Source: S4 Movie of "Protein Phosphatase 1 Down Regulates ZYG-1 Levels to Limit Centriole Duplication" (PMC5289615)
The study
The authors use mutants, RNAi and live imaging of early C. elegans embryos to ask whether protein phosphatase 1 (PP1) and its regulators have a role in centriole duplication. Embryos express two PP1 catalytic subunits, GSP-1 (PP1 beta) and GSP-2 (PP1 alpha).

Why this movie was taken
It shows an embryo in which both subunits were depleted together by feeding RNAi (worms placed on a 50:50 mix of the two bacterial strains at the L4 stage, for 28 h before analysis), for comparison with embryos depleted of only one. GFP::histone (green) marks chromatin and nuclei; mCherry::SPD-2 (red) marks centrosomes (SPD-2 is a component of centrioles and of the pericentriolar material). Single panel; the live imaging in the paper used a spinning disk confocal microscope. There are 52 frames; the printed clock runs from 00:00 to 55:02, read here as min:s (units not printed), about 65 s per frame on average. Scale bar 10 µm. The bright green spots at the left in the first frame are not explained in the paper.

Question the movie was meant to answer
How do the chromosomes behave during the early embryonic divisions when both PP1 subunits are depleted?

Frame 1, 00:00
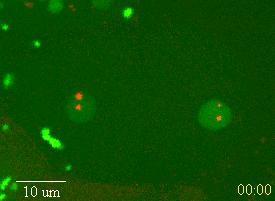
An early C. elegans embryo is filmed here, with GFP::histone marking its chromatin and mCherry::SPD-2 its centrosomes. Normally each centrosome pair separates to opposite sides of the nucleus, recruits pericentriolar material and builds a bipolar spindle; chromosomes condense, align and split cleanly into two sets. PP1 dephosphorylates mitotic kinase substrates, so in other systems its loss disturbs kinetochore attachment, segregation and chromatin decondensation. Removing both GSP-1 and GSP-2 asks whether the two subunits cover for each other in these tasks, and in limiting centriole duplication.

Both main nuclei, about 27 µm apart, are in interphase or at most very early prophase: their histone signal is diffuse and rounded, with no condensed chromosomes. Each carries two SPD-2 foci only 2–3 µm apart, so the centrosomes have not yet taken up opposite poles; the left pair is already the brighter, so that cell is probably ahead. Centrosomes at both nuclei fit a two-cell embryo better than a zygote, where they accompany only the sperm pronucleus, but no membrane is labelled, so this stage is provisional. The two-lobed condensed histone body at the embryo's outer edge, next to the left cell, has no SPD-2 focus and is probably a polar body; the other compact bodies farther out I cannot assign.

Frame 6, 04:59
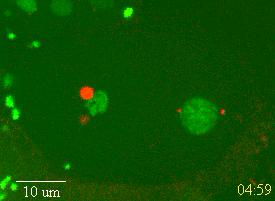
The cell on the left drives into mitosis ahead of its neighbour. Its SPD-2 foci swell into large masses, as expected when maturing centrosomes recruit pericentriolar material, while its faint, diffuse histone signal resolves into peripheral strands and then contracts to a clump about 5 µm across. The nuclear envelope has probably broken down, though nothing marks it. Its centrosomes are about 5 µm apart but both lie on the same side of the chromatin, which has not formed a plate between them. This could be faulty centrosome positioning or chromosome capture, or a spindle viewed obliquely; the dimmer centrosome may simply be out of focus.

In the right cell, the centrosomes reach opposite sides of an enlarged, still round nucleus with grainy chromatin, so it is in prophase with little SPD-2 recruited. AB normally divides before P1, so the left cell is probably AB, supporting a two-cell stage.

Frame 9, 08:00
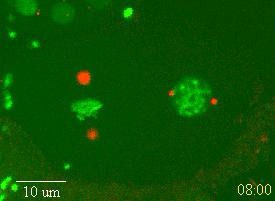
The left cell now assembles a bipolar spindle: its centrosomes sit about 11 µm apart with the chromatin between them, compacted into a rough band about 6 µm long. This came late and quickly. One minute in, both centrosomes still lay on one side; a minute later the dimmer one appeared across the chromatin, brightening as it came. That fits a tilted spindle swinging into the focal plane better than the faulty positioning I raised earlier, though real migration could contribute. The band remains thick and ragged, with strands reaching toward one pole. These may be chromosomes still congressing, or poor alignment if reduced PP1 disturbs kinetochore attachments; residual tilt could also widen it.

In the right cell, chromatin condenses into bright strands within a still-round nucleus, and SPD-2 accumulates modestly at opposite poles. Its centrosomes lie roughly along the line joining the cells, whereas the left spindle runs across it, matching the normal P1 and AB orientations. Neither cell shows extra centrosomes or anaphase yet.

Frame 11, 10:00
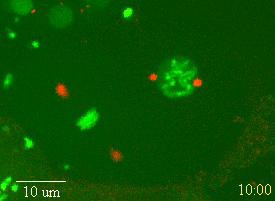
The left cell, probably AB, completes congression and pulls its spindle poles apart, probably entering anaphase, though its chromosomes have not visibly separated. Within a minute, the ragged band tightens into a smooth plate about 6 µm long. The strands I noted earlier were therefore probably still congressing, and gross alignment does not require normal PP1 levels. A minute later, the poles are about 17 µm apart, up from 11 µm, yet the chromatin remains one shorter, thicker mass between them. This could be sister sets only beginning to part or chromosomes resisting separation; tilt could hide a gap.

The spindle also swings by about 30°, mostly in the last minute, resembling the normal skew of AB as it elongates within the eggshell. The stretching of one SPD-2 mass may reflect cortical pulling.

The right cell, probably P1, remains in prophase, with clearer chromatin threads and larger SPD-2 foci. Its nucleus shifts about 5 µm sideways and toward AB, possibly as AB's changing shape rearranges the embryo.

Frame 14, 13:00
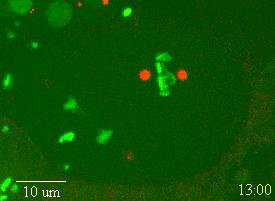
AB segregates its chromosomes into two sets, but not cleanly. A chromatin strand still joins them at 6 µm apart, and a faint tail trails from one set after they reach about 9 µm. The mass seen at 10:00 was therefore at or near anaphase onset, not blocked. Persistent cohesion, DNA entanglement or faulty kinetochore attachment could each cause such a bridge; reduced PP1 could contribute, but the movie cannot say how. AB's SPD-2 masses fade, probably as pericentriolar material disperses, although focus may contribute. Both sets remain compact, with no reformed nuclei yet.

P1 enters prometaphase between 11:00 and 12:00: its round haze of nuclear histone vanishes, implying envelope breakdown, and leaves separate, rod-like chromosomes. Within a minute most join a plate between enlarged centrosomes, which draw closer from 9.5 to 7.5 µm. Several chromosomes still lie off the plate, as expected in ongoing congression.

The bright body near AB's chromosomes approached from AB's outer edge, so it is probably a polar body rather than a lagging chromosome.

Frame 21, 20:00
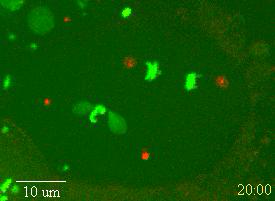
The two blastomeres now differ: P1 segregates its chromosomes without a visible bridge, whereas AB exits mitosis with its daughter nuclei apparently still tethered. P1's stragglers join a narrow plate by 15:00, and anaphase begins between 17:00 and 18:00, some 7 min after AB's and about 6 min after P1's nuclear envelope broke down. Control one-cell embryos take about 3 min for that step (PMC10488725), so mitosis may be slowed. Its two ragged sets move from about 4 to 8 µm apart, and its SPD-2 becomes dimmer and patchier as pericentriolar material disperses.

AB's chromatin turns diffuse and swells, so nuclei are reforming and reduced PP1 has not blocked decondensation. Tails point inward from both nuclei, and at 20:00 the nuclei are teardrop-shaped and slightly closer than at 13:00. Their SPD-2 foci lie 7–9 µm away. The bridge probably holds the nuclei back. These foci shrank and then brightened again, probably recruiting for the next cycle.

The condensed body, now curled between AB's nuclei, is most likely a polar body carried in by the furrow: it arrived from outside AB after anaphase had begun, so its bulk is not trapped AB chromatin, although the AB tails end beside it. In the paper's wild-type movie a similar body settles between the AB daughters, and AB blastomeres normally engulf the second polar body (PMC11581207).

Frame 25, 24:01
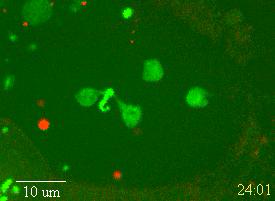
The AB daughters enter the next cycle still tethered, and each splits a centrosome pair. By 24:01 a thin histone tail from each nucleus converges on the upper end of the condensed body, so the bridge has outlasted nuclear reformation. The right nucleus also turns brighter and coarser, probably early prophase, meaning the cell cycle has not waited for the bridge to resolve.

Each AB daughter shows two SPD-2 foci. In the right one they separate from about 3 to 9 µm: the dimmer focus reaches the nucleus, while the brighter stays about 12 µm away. The nucleus, held by its bridge, has probably not gained its usual attachment to both centrosomes. No extra centrosomes are evident.

P1's sets reach 10 µm apart without a visible bridge, although one set briefly trails a strand on its outward side. They round into diffuse nuclei mainly between 23:01 and 24:01. SPD-2 disperses, leaving two tiny foci about 2 µm apart, probably separated centrioles, still 7–9 µm from the centre of the inner nucleus. A gap of this size soon after mitosis therefore occurs without a bridge too; what sets the AB daughters apart is that theirs persists into the next prophase.

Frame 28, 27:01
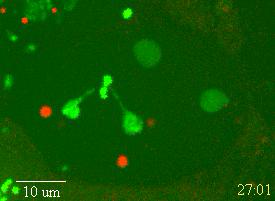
The AB daughters advance together into prophase while still carrying the chromatin tails of their failed separation. Their histone signal brightens and coarsens, the left nucleus shrinks, and the hollow centre of the right one fills in. The nuclei move from about 9.5 to 12.5 µm apart and the tails lengthen, so the tether is stretching or has been cut. Both tails angle to one point, perhaps where the furrow pinched the bridge. By 27:01 small gaps separate them from the condensed body, which again favours a polar body, though the link may be out of focus.

Each AB daughter still shows only two SPD-2 foci. The left pair's brightness reverses within a minute, so unequal intensity largely reflects depth. The right nucleus keeps one focus beside it while the other wanders 8–12 µm away, consistent with poor attachment.

P1's daughters stay in interphase: their nuclei swell to about 5.5 µm, dim and move 10 to 16 µm apart. The normal AB-before-P1 timing therefore persists. The posterior one tapers toward a tiny SPD-2 focus, suggesting centrosome attachment there.

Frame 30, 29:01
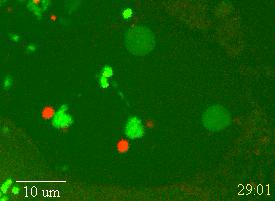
The AB daughters go from prophase into what looks like prometaphase as their chromatin tails break up, so the bridge does not lock them out of a second mitosis. The left tail is reduced to specks by 28:01 and to a short stub a minute later; the right one then detaches from its nucleus as a faint, beaded thread. Either the stretched chromatin snapped, or envelope breakdown released it, with most retracting. The leftover fragments could mean lost DNA, though focus may hide thin links.

In that last minute the centrosomes also close in: the left cell's bright one comes from about 6.5 to 3 µm from its chromatin, and the right cell's pair from 11 to 7 µm apart. P1's centrosomes drew together similarly at its prometaphase, suggesting that spindle microtubules now capture chromosomes, compensating for the earlier poor attachment. Each daughter still has two SPD-2 foci.

The condensed body stays compact as the tails vanish, favouring a polar body. P1's daughters remain in interphase; the anterior nucleus grows to about 6 µm.

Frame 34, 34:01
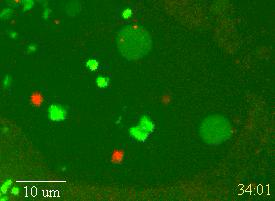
The right AB daughter probably begins anaphase. Its chromatin, a round mass with a dimmer centre at 31:01 and no clear edge-on plate, becomes two touching sets about 2.5 µm apart along the spindle axis by 34:01. Its poles jump from about 10 to 15 µm apart in the last minute. This comes about 5 min after probable envelope breakdown, much like AB and P1. The inherited bridge damage therefore adds no obvious arrest, although all three are slower than the roughly 3 min of control one-cell embryos (PMC10488725). Whether another bridge forms is not yet clear.

The left daughter absorbs its tail stub but shows no separation. Its dimmer centrosome crosses the chromatin, then leaves focus, so a tilted spindle may hide division.

Beaded chromatin remnants stay off the right spindle, probably excluded DNA. The condensed body, which they briefly seemed to rejoin, splits into two bodies about 4 µm apart without SPD-2 foci. It was already two-lobed when it sat outside AB in the first frame, so these are probably two masses of the same polar-body chromatin, perhaps with bridge remnants stuck to it.

P1's daughters stay in interphase; the enlarging anterior nucleus carries two small SPD-2 foci.

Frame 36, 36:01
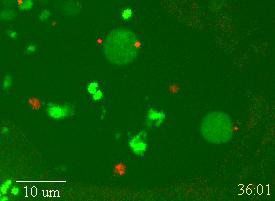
The right AB daughter now carries through anaphase, and again the separation is not clean. Its chromosomes stay joined as an elongated mass with a dim centre at 35:01, then separate into two sets about 6.5 µm apart by 36:01, while its poles move from about 15 to 19 µm apart, nearly all in the last minute. Both sets are ragged, with strands trailing toward each other, and a thin, faint link appears to join the strand tips. Lagging arms, merotelic attachments or unresolved DNA links could explain this.

The left daughter's chromatin spreads away from its visible centrosome, whose SPD-2 becomes dimmer and patchier. This fits anaphase on a tilted spindle, but no second set is clear.

P1's anterior daughter, probably EMS, prepares for mitosis: its two SPD-2 foci brighten and move from about 4 to 8 µm apart, reaching opposite sides of a still-diffuse nucleus. The posterior daughter lags, as P2 normally does.

The two condensed bodies draw back together, so their parting was not segregation. Beaded chromatin remnants persist outside the spindle.

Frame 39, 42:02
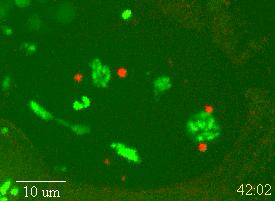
Both AB daughters now repeat their mother's defect, segregating their chromosomes with bridges. The left one was dividing on a tilted spindle: its second set emerges by 38:01, and a strand still joins the sets at 42:02 as they move from about 5 to 9 µm apart. In the right one, trailing chromatin nearly spans the gap at 38:01; by 42:02 its sets are about 15 µm apart, with no link in the focal plane. Damage inherited from AB's bridge or a fresh segregation fault from reduced PP1 could explain this.

As pericentriolar material disperses, centrioles separate. The right daughter's lower pole resolves into the expected two SPD-2 foci, but at 37:01 the left daughter's visible pole shows one separate focus beside an elongated, apparently double one. That is probably three centrioles at one pole, which would fit loss of PP1's limit on centriole duplication; poles in the paper's sds-22 mutant movie break up into three foci at the same stage. A PCM fragment could mimic this.

No frames cover 38:01–42:02, during which EMS goes from prophase to prometaphase or early metaphase: its round nucleus is lost, and chromosomes gather between larger centrosomes about 9 µm apart. P2 follows more slowly, in prophase with condensed threads and two opposed centrosomes.

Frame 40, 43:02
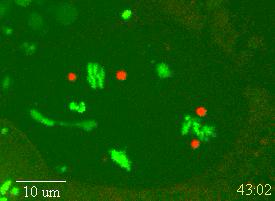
P2 breaks down its nucleus while EMS approaches or reaches metaphase, so P2 trails its sister by only a few minutes. In P2, the round mass of condensed threads opens into separate rod-like chromosomes lying across the spindle, and its centrosomes draw in from about 7.5 to 6.5 µm apart. P1 and the right AB daughter shortened in the same way at this stage.

EMS's chromosomes resolve from a ring-like mass into parallel bands about 5 µm long and under 2 µm apart, while its poles move only from about 9 to 10 µm. With so little pole movement these are probably chromosomes lining up across a plate still forming, although sister sets just beginning to part would look similar.

The left AB daughter's sets remain joined by a continuous strand, and their spacing barely grows beyond 9 µm. The right daughter's sets go from about 15 to 20 µm apart with no link in focus, so a link there is either absent, too thin to see or out of plane. The bridge probably restrains the left sets, although their tilt may hide some movement. Neither AB daughter's chromatin has visibly decondensed yet.

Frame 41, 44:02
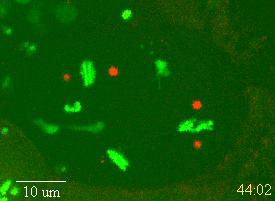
P2 gathers its chromosomes onto a plate while EMS tightens the one it has, so both are probably in metaphase within minutes of each other. In P2, scattered rods become a band about 8 µm long across the spindle, with a notch in the middle, and its poles re-extend from 6.5 to 8 µm apart. Reduced PP1 therefore still allows rapid congression here.

In EMS the parallel bands draw closer together and the poles stay about 10 µm apart, which fits metaphase rather than anaphase. Double lines fit a metaphase plate of holocentric chromosomes, whose sister kinetochores face opposite poles along their length.

In the left AB daughter, both sets dim and blur, and a gap opens in the strand, leaving a tail from one set pointing at the other. The bridge may have thinned or broken as decondensation begins, but focus could hide a link. Spacing stays near 9 µm, so any break has not yet released the sets. The right daughter's sets level off near 20 µm, still compact, and a short thread now hangs from the upper set toward the lower one.

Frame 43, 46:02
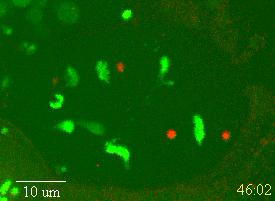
EMS now enters anaphase and so far parts its chromosomes cleanly. Its double plate becomes two parallel sets about 3 µm apart at 45:02 and 6 µm at 46:02, while its poles go from about 10 to 13 µm. SPD-2 begins to fade, and no bridge is visible. With P1 also apparently bridge-free, the defect seems worse in the AB lineage, though thin or out-of-focus threads could be missed.

P2 remains in metaphase, with one tight plate. Its spindle lengthens from 8 to 11 µm, then swings to almost 90° from its starting orientation, mostly in the last minute. Cortical pulling probably reorients it; a cue from EMS is known to orient P2 in normal embryos.

The left AB daughter's sets draw back from about 9.5 to 6 µm, recoiling as AB's did. A hidden tether may persist, so the gap at 44:02 is weak evidence for a break. In the right daughter, a hooked strand and faint specks now lie between the sets, which points to a thin link that was out of focus or too faint earlier.

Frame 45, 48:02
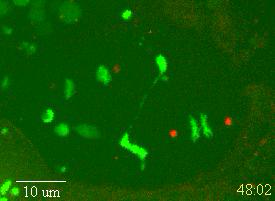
The right AB daughter's chromosome sets prove to be still tethered, about 14 min after anaphase began. Its hooked strand extends into a thin, beaded chromatin thread, which by 48:02 nearly spans the gap to the other set. The sets also draw closer, from about 19.5 to 17 µm. The thread probably came into focus rather than formed anew, since trailing chromatin nearly joined the sets at 38:01. Both sets remain compact, longer after anaphase than AB or P1; reduced PP1 or the tether might delay decondensation.

The left AB daughter's sets, only 5 µm apart, round into smoother, dimmer masses, probably reforming nuclei.

P2 enters anaphase between 47:02 and 48:02: its plate thickens, then splits into parallel sets 2.4 µm apart as the poles recover from 10 to 11 µm. EMS, at late anaphase or telophase, separates its sets to about 7 µm while SPD-2 disperses. Neither shows an obvious bridge, though P2 is too early to judge.

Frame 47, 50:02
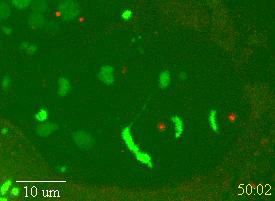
P2 carries its chromosomes through anaphase without a visible bridge, extending the contrast with both AB daughters. Its sets move from 2.4 to 5.5 and then 7 µm apart, as its poles spread from 11 to 14 µm. Its chromatin also comes nearer the poles, so spindle elongation is not the only contributor. EMS exits mitosis: its separate sets dim, swell and reach 9 µm apart.

The right AB daughter's thread runs continuously between its sets at 49:02, confirming a bridge about 15 min after anaphase onset. The sets close from 17.5 to 14 µm, perhaps through tether recoil. The upper set dims and smooths, probably decondensing, while the lower stays bright and stretches to about 9 µm; damage or delayed mitotic exit could explain this asymmetry. A small chromatin piece moves about 3.5 µm from the upper set, possibly forming a micronucleus.

The left AB daughter's nuclei decondense further and move from 5 to 7.5 µm apart. A tail on one points toward the other at 49:02, so damaged chromatin again enters interphase.

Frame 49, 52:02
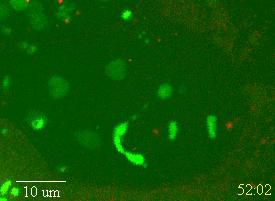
The right AB daughter's bridge is breaking up while its two chromosome sets exit mitosis unequally. The thread still spans most of the gap at 51:02, but by 52:02 only two faint beads remain along its path, suggesting stretching or fragmentation, though focus may hide thin links. The upper set rounds into a nucleus about 3 µm across, with the dim chromatin piece keeping pace beside it, as a micronucleus would. The lower set remains bright and bends into a hook roughly 10 µm long. If cytokinesis has separated the sets, each could follow its own exit timing; trapped or damaged chromatin could also resist decondensing.

EMS's daughters decondense into smooth, round nuclei and move from 9 to 12 µm apart without a visible bridge. The left AB daughter's nuclei also separate, from about 7.5 to 11 µm, but one tapers toward the other, so a past or remaining tether still shapes it.

P2's poles barely spread further and its SPD-2 fades, while its sets, nearly 8 µm apart, remain compact and apparently unbridged: late anaphase or telophase.

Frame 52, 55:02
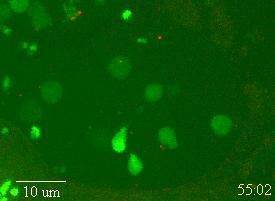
The right AB daughter's unresolved division ends with abnormal nuclear material, while P2 finishes cleanly. The bright hooked chromatin parts into two pieces by 53:02, and by 55:02 these are smooth teardrops nearly 6 µm apart, one pointing toward the sister nucleus and the other toward its partner. Stretching or a furrow may have divided one trapped chromosome set. The condensed polar-body chromatin cannot be the source: it stays in view, at least 12 µm from this set throughout the daughter's division, and ends beside a left-daughter nucleus at the anterior edge. So the unequal mitotic exit is real, since the sister nucleus swells to nearly 4 µm, with the probable micronucleus still beside it.

P2's bars dim and thicken, then round up into nuclei about 11 µm apart with no visible bridge. Such prompt decondensation argues that any persistent condensation is local.

Overall, double depletion is accompanied by bridges in AB and both its daughters, but none visible in P1, EMS or P2. All these spindles had two poles; the only sign of excess centrioles was the probable third SPD-2 focus at one left-daughter pole at 37:01. Residual PP1 may remain after RNAi.

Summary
In early embryos, centrosomes mature by recruiting SPD-2 and build bipolar spindles that align and part chromosomes, which then decondense into new nuclei. PP1 opposes mitotic kinases in these steps. Here, with both subunits targeted by RNAi, the machinery kept running but did not always separate chromatin completely. AB, identified provisionally, aligned its chromosomes by about 9–10 min and parted them by 11:00 with a bridge. Its daughter nuclei were teardrop-shaped at 20:00 and kept tails into the next prophase, yet entered mitosis near 29:01. The right daughter began anaphase at 34:01 and the left by 38:01; both formed bridges. P1 (anaphase 17:00–18:00), EMS (45:02) and P2 (48:02) segregated without visible bridges, in the normal AB-before-P1 and EMS-before-P2 order. All spindles were bipolar, but one pole of the left AB daughter probably showed three SPD-2 foci at 37:01. By 55:02 most nuclei were round, but the right AB daughter left two bright teardrops and a probable micronucleus. The condensed body among the AB daughters came from outside AB and stayed clear of the teardrops, so it is most likely polar-body chromatin and the teardrops are the cell's own chromosomes.

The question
Chromosomes still condense, congress, enter anaphase and usually decondense, but some sister sets fail to separate fully. Bridges appear in AB (11:00–13:00, tails at 20:00–27:01), its left daughter (42:02–43:02) and its right daughter (36:01–38:01, thread continuous at 49:02, teardrops at 55:02). P1, EMS and P2 show none (20:00, 46:02, 50:02), though thin or out-of-focus threads could be missed. Later AB-lineage bridges may be inherited damage rather than fresh errors. The movie answers the question partly: it clearly shows defective segregation in one embryo, and the paper's wild-type movie shows no such bridge in AB or P1. Without single depletions it cannot establish redundancy, frequency or cause. Residual PP1 may also remain.

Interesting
1. Bridges are confined to the AB lineage. AB may be more sensitive, or one chance error may have propagated; in another double-depleted embryo from the paper AB parts without a visible bridge, so the defect varies. P1 also trails AB by about 7 min here, against about 4 min in that embryo. Under replication stress P1 is delayed more than AB (PMC5058509), and incomplete replication makes bridges (PMC5820297), so unfinished replication is a possible but untested cause. Scoring many embryos in full z-stacks, with single depletions, controls and checkpoint loss, would separate these explanations.

2. The probable third SPD-2 focus suggests excess centriole duplication, as in the paper's sds-22 mutant, where poles also break up into three foci. I am moderately sure of it: two of the three touch. A centriole-wall marker in z-stacks would settle it.

3. AB's daughter nuclei lie 7–12 µm from some SPD-2 foci (20:00–27:01). The bridge may hold nuclei away, or PP1 loss may weaken attachment. P1's unbridged daughter also starts 7–9 µm from its foci (24:01) but has one close by 30:01, so the persistence is what is unusual. Cutting the bridge with a laser would test whether the nuclei return.

4. The right AB daughter's lower set stays bright and becomes two teardrops (53:02–55:02), with a possible micronucleus by its sister. A furrow may cut trapped chromatin, and local damage may delay decondensation. I am fairly sure the nuclei are abnormal, less sure why. Membrane, lamin and DNA-damage markers would test it.

